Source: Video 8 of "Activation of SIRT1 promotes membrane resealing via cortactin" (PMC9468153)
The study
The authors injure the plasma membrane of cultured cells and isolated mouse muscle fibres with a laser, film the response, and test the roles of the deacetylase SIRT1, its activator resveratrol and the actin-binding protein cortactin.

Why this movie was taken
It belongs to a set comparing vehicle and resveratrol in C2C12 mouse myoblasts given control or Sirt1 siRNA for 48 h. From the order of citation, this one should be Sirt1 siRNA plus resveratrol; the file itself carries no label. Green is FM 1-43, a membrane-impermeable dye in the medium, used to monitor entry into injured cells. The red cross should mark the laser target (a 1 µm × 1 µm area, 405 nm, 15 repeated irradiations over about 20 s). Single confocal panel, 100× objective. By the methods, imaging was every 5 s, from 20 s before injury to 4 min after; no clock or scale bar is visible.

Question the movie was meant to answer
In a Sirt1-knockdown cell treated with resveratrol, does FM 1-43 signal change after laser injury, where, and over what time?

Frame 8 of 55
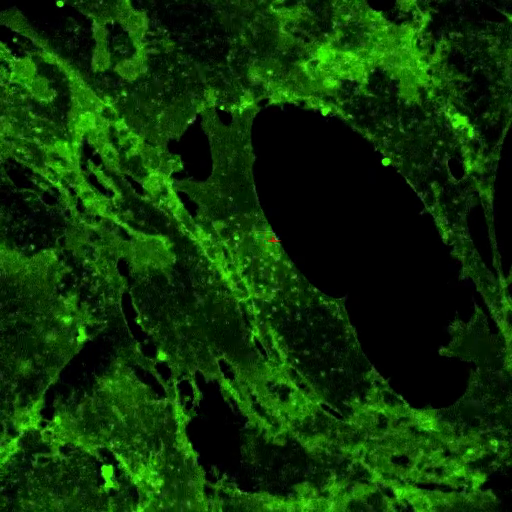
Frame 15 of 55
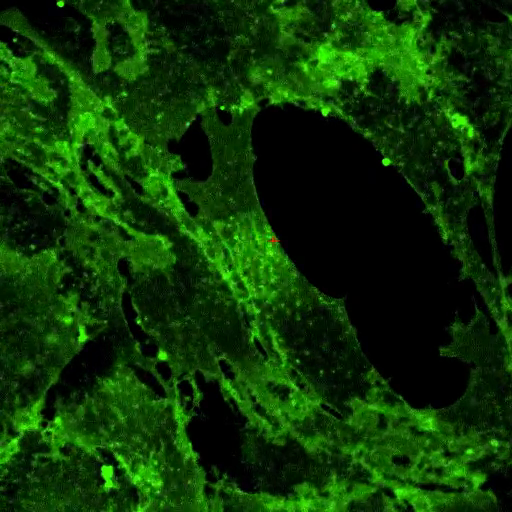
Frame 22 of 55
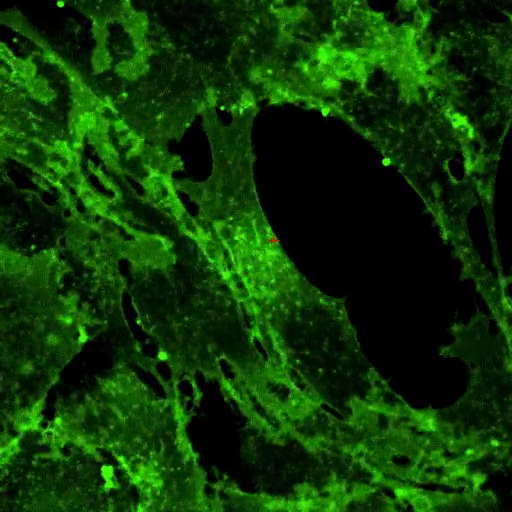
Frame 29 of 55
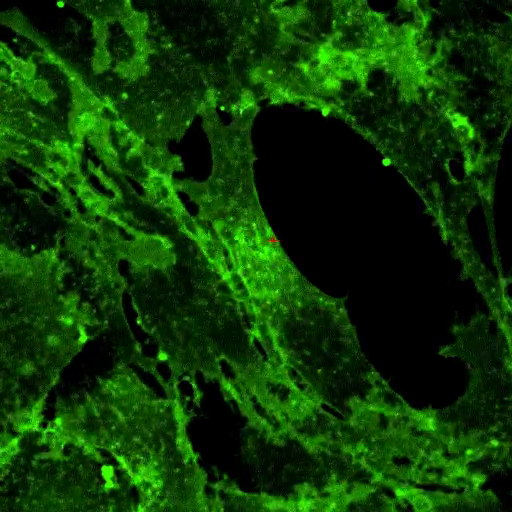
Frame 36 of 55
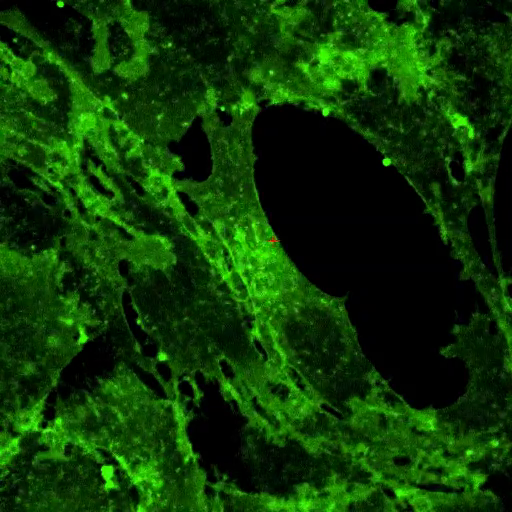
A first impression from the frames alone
Whole-cell dye gain grows roughly with the square root of time, so slowing uptake need not mean a closing hole. The frames show a labelled zone that spreads ever more slowly both ways from the wound and never clearly stops. Taking total gain at frame 15 as 1, the rounded ratios in the notes give about 0.33, 1, 1.5, 1.9, 2.3, 2.6, 2.9 and 3.05 at about 15, 50, 85, 120, 155, 190, 225 and 250 s. Against the square root of time these lie near a straight line that extrapolates to zero at about 5 s, close to the observed onset. The half-times of about 20, 45, 90 and 130 s in successive zones also fit if the zones are about evenly spaced. Dye spreading by hindered diffusion from a near-constant source is expected to do this. Inference: the deceleration, which the notes read as a probably narrowing leak, could arise from cell geometry and membrane binding with no repair. A small fixed wound area would then plateau whether or not the hole closed. Clipped pixels near the wound could also imitate that plateau.

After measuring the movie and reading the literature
Slowing dye entry need not mean wound closure
In one laser-wounded muscle cell the dye signal keeps rising but ever more slowly, and a simple model of dye spreading through that cell's outline from a wound that stays open reproduces the slowing about as well as one in which the wound slowly narrows, so the slowing alone does not show repair.

What cannot be tested comes first. No calcium-free film or late second dye exists, so the state of the hole is inferred. The model used here fits one of four cells tried; in Videos 5, 6 and 7 it leaves 15-20% residuals. The claim is kept to this one cell.

The cell, a C2C12 myoblast shown in the lower row of Fig 2c, takes up FM 1-43 from about frame 7, and label reaches both ends by frame 55. Gain slows from 1.72 to 0.50 grey levels per frame without stopping. It is only roughly a square root: the exponent is 0.64 with onset free and 0.68 with onset fixed, and drifts from 0.82 to 0.57. Leaving out bright pixels near the display ceiling gives 0.84. The first reader's curve is right in kind, approximate in law.

Does slowing imply closing? I simulated diffusion on this outline. A source that never closes gives a total exponent of 0.66 and follows the total to 1.4%. Zone fits are 4.8% for permanent and 4.3% for a 200 s decay in the linear model; with saturating signal or saturable binding the permanent source is the better one. A recovery test picks the right model in nearly every synthetic case, so the flip comes from model error, and I cannot choose. Sudden closure by 120 s is worse in all three forms (8-20% or more). The raw reason is that near-wound signal holds or rises while distant zones climb; a sealed wound should feed far zones from near ones. The near-wound signal thus leans towards continued entry for some minutes, unlike the reader's statement that it says nothing. Amplitudes were free per zone; with one shared amplitude all models are poor.

All five other movies decelerate, but only Video 7 is near a square root, and overall exponents do not sort by treatment. In the paper, myoblast and most myotube curves slow, including cytochalasin D, whereas isolated fibres rise almost linearly. Cell geometry could explain that contrast; I did not test it.

The paper plots the mean curve and calls entry persistent, so it does not make the error warned against. Others score an FM plateau as repair; diffusion with closure has been modelled for calcium. What remains new is small: in one myoblast, an open and a slowly narrowing wound fit alike. Calcium removal, which keeps dye flowing in Dictyostelium, or a late second dye would decide.

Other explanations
1. Slow narrowing (time constant 100-200 s) plus diffusion: nominally best in the linear model (4.3% against 4.8%), worse in the other two forms; about 45%, overlapping with the best explanation. 2. Sealed within about 2 min, then redistribution: poor in all three forms, including saturable immobile binding (step 120 s 13.2%, step 60 s 19.5%; coarse grid, best values at its edge); about 10%. Closure at about 180 s is not excluded (7.1% linear, 4.8% saturating). 3. Detector or display ceiling makes the slowing: real by the wound and lowers the exponent (0.84 without bright pixels), but distant unclipped zones show delay and spread; sole cause about 5%. 4. General dye loading: small (whole-cell gain 49 raw, 46 corrected); about 3%. 5. True square-root law: rejected by the free fit; about 5%.

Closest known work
Nearest: PMC7895973 (opened, passages read): 2D diffusion model with hole closure for calcium after laser injury. Same logic; differs in tracer, calcium removal, a generic box, and closure marked by the calcium maximum. PMC7432481 (opened): FM 1-43 in laser-injured myoblasts, plateau scored as repaired and unabated rise as failed; the rule questioned here; no diffusion model in the passages read. PMC7226253 (opened): Dictyostelium, FM 1-43 and propidium influx cease in seconds with calcium and do not cease with EGTA. PMC4942495 (opened): FM 1-43 curves across cell lines, exponential statistical model. PMC6594621 (opened): earlier SIRT1 paper, same assay. Left as new: only a distance-and-time fit of FM spread in one myoblast showing that open and slowly narrowing wounds fit alike.

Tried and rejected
Exact square-root law. Sudden closure by 120 s, in linear, saturating-signal and saturable-binding forms. Gamma or outline choice as the source of the exponent. Bystander loading. Source model on Videos 5, 6, 7: inadequate. Video 6, with near-wound signal down to 0.84 of its peak and a stalled total, shows a decline can be seen, though its field also dims. Recovery test on synthetic curves now run. Withdrawn from the first draft: that late rate and distant zones carry the closure information, which was not tested. Eight literature searches used.

